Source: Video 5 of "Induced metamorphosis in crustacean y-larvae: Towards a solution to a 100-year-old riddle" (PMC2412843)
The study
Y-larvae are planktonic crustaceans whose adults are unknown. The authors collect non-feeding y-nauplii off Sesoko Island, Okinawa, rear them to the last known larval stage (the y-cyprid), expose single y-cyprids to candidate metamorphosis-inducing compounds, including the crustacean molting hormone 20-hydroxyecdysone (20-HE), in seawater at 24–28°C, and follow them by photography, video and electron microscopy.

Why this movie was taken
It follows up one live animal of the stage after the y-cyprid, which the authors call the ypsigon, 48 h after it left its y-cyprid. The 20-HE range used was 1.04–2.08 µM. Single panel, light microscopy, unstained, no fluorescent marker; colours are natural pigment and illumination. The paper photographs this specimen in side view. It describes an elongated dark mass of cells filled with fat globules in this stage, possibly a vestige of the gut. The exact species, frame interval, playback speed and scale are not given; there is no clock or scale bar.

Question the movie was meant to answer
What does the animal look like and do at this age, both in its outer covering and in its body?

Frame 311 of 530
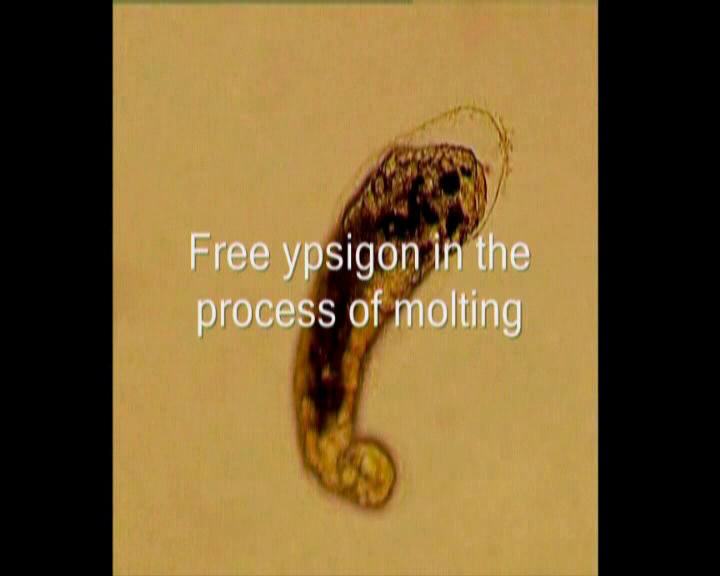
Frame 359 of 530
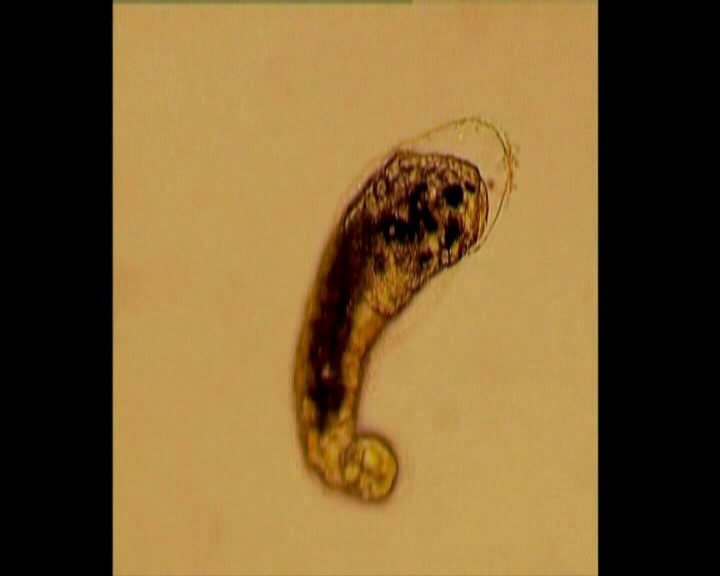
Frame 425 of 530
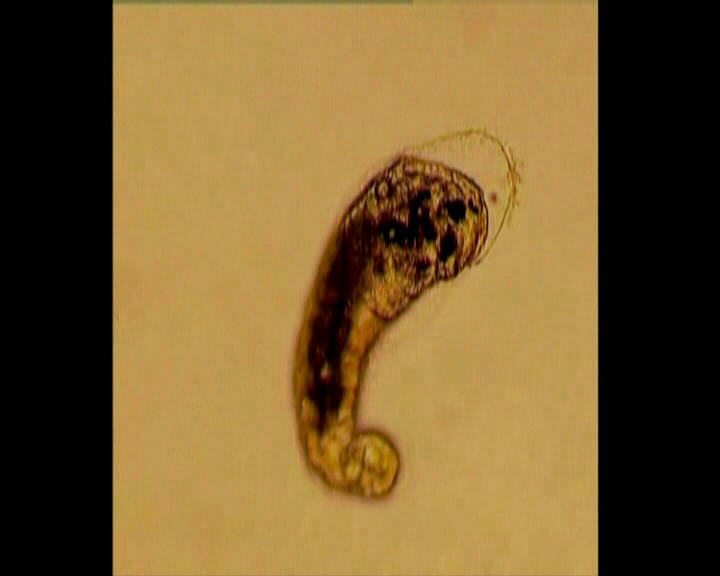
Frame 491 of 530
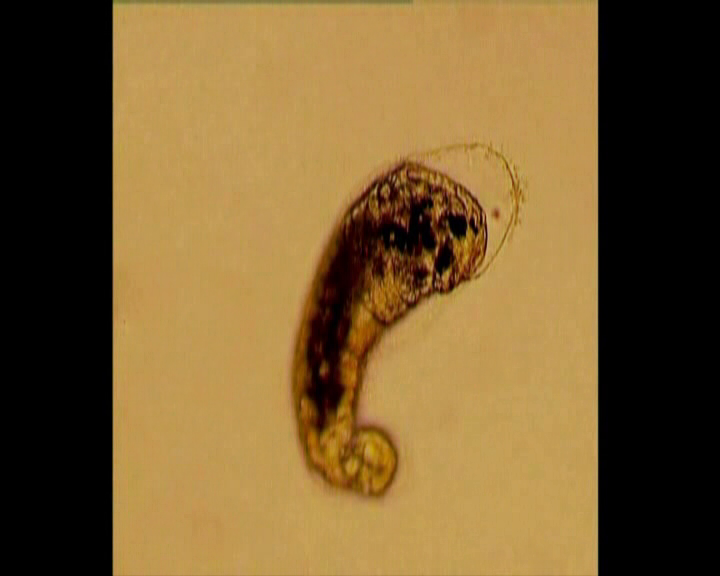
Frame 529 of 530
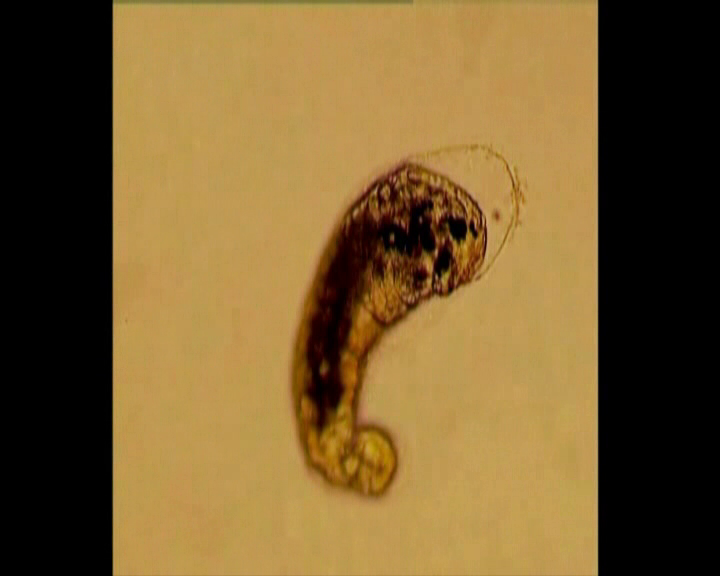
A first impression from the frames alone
A sharp corner forms at the convex shoulder exactly where the hood line joins the body, suggesting a local tether. Seen: early on, a separate cuticle line runs outside the rounded convex shoulder. Later the hood appears to spring from a pointed corner of the body there, while the concave front pulls away freely, and the corner persists to the end. Inference: old cuticle and body may still be joined or pressed tightly together at this spot, making it a pivot for the asymmetric retraction. Both outlines could also simply overlap in projection.

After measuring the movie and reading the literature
Molting larva's shoulder meets its old skin
In one molting y-larva juvenile, the gap between the body and its loosened old skin closes at a shoulder bump that was there from the start, while the gap at the tip widens; the movie cannot tell touching or overlap from a real attachment, but the simpler reading is touching or overlap.

The tests that would separate a tether from contact, a focus series or sections through the corner, cannot be run on this movie. What follows is one animal in one movie; no other ypsigon movie shows a separated old cuticle (0 of 3 opened).

The ypsigon is a limbless, slug-like juvenile of a y-larva. Here it is molting: the old cuticle stands off its broad end like a hood while the body bends and shortens. The first reader saw a sharp corner form where the hood seems to spring from the convex shoulder, and suggested a tether.

Part of this is there. The gap at the shoulder, 7-8 px, is resolved in 22 of 22 samples before frame 222, closes at about frames 225-260 and is found in 0 of 32 samples after frame 345 along the outward ray. A gap of similar size 15 px away stays resolved in 30 of 31 samples of frames 224-400, so general blur does not explain the early part. The tip gap meanwhile grows from 28.5 to 46 px.

Two parts fail. The bump with its notch is present from frame 1 and its angle stays obtuse, 132-140 degrees; it stands out because the face in front of it becomes convex. And the cuticle does not end there: an outer line lies outside the flank behind the bump in 42 of 43 samples of frames 150-400. After frame 400 that line is close to the false-line level of blank background (22 of 156), and weak lines outside the corner cannot be assigned.

Since the space was open first, tissue that never separated is unlikely in this plane. The simplest reading is a bump touching, or overlapping in projection, a loose old skin (about 77%). Fig 2D of the same animal shows a tangential approach with the gap reopening behind, though perhaps on the other side.

A fibre is not excluded (about 12%). The junction moves no more than about 3-5 px along the hood while the head turns 27 degrees. The tracking is partly circular, and a body-only corner did not settle it. Molting isopods do keep such fibres (PMC3335404), so a tether would be a new case of a known kind.

A thin line at the front tip in frames 2-76 is a separate lead; it is lost on refocusing.

The source reports the wide separation but not the contact (all five figures opened). Low interest.

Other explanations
(1) Overlap in projection only, 25% (counted above). For: transmitted light, gaps below about 5 px not resolved, weak unassigned lines outside the corner late. Against: local closure lasting about 270 frames while a gap 15 px away stays resolved (30/31, frames 224-400).
(2) Discrete tether at the corner (fibre or muscle-tendon link), 12%. For: little or no slip, head pivots, hood apex at the junction; such fibres exist in molting isopods. Against: open gap and no reproducible strand at this spot in early frame averages; bump precedes closure; muscles described as degenerating. A fibre out of the focal plane would be missed.
(3) Never-separated epidermis or seam here, <3%: contradicted in the focal plane by 22/22 open-gap samples.
(4) Hood folded or kinked by the bump, about 6%: a small step in the hood near the junction. Remaining few per cent: something else.
Side lead, not this finding: a thin line from the front tip towards the hood apex at x about 460 in three frame averages between frames 2 and 76 (dip 4-23%, noise 2-4%). The 4% end next to the hood is weak, so a full crossing is not proved; it is lost on refocusing.

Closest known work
Nearest: PMC2412843 (source, read in full): same animal; separation reported, a tangential contact visible but not discussed in Fig 2D. 
PMC3335404 (opened at passages): in premolt isopods fibres cross the ecdysal space at muscle attachment sites. Same: local links between old cuticle and epidermis in a molting crustacean. Differs: shown by electron microscopy; no link is shown here.
PMC3364257 (opened at passages): barnacle cyprid epidermis separates unevenly and body movements slough the carapace. Differs: cyprid-to-juvenile molt.
PMC2678073 and PMC9671813, opened at passages: restate the ypsigon finding; no molt detail in the passages read.
Left as new: only the measured course of gap closure at one shoulder in one animal. No attachment is established.

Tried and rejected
First contour-angle run caught the hood at early frames; discarded and redone, still noisy before frame 224. Template tracks were poor at frames 103-140 (scores to 0.46); slip and pivot values use about frame 145 on. Hood beads too faint near the corner to test slip below 3-5 px. Body-only corner does not clearly settle slip. Some gap values at 100 and 20 degrees in a check are path errors and unused. Faint shoulder strands in a check (frames 103-200) did not reproduce in frame averages. My first draft gave 40/41 for the flank line; the correct sum is 42/43.

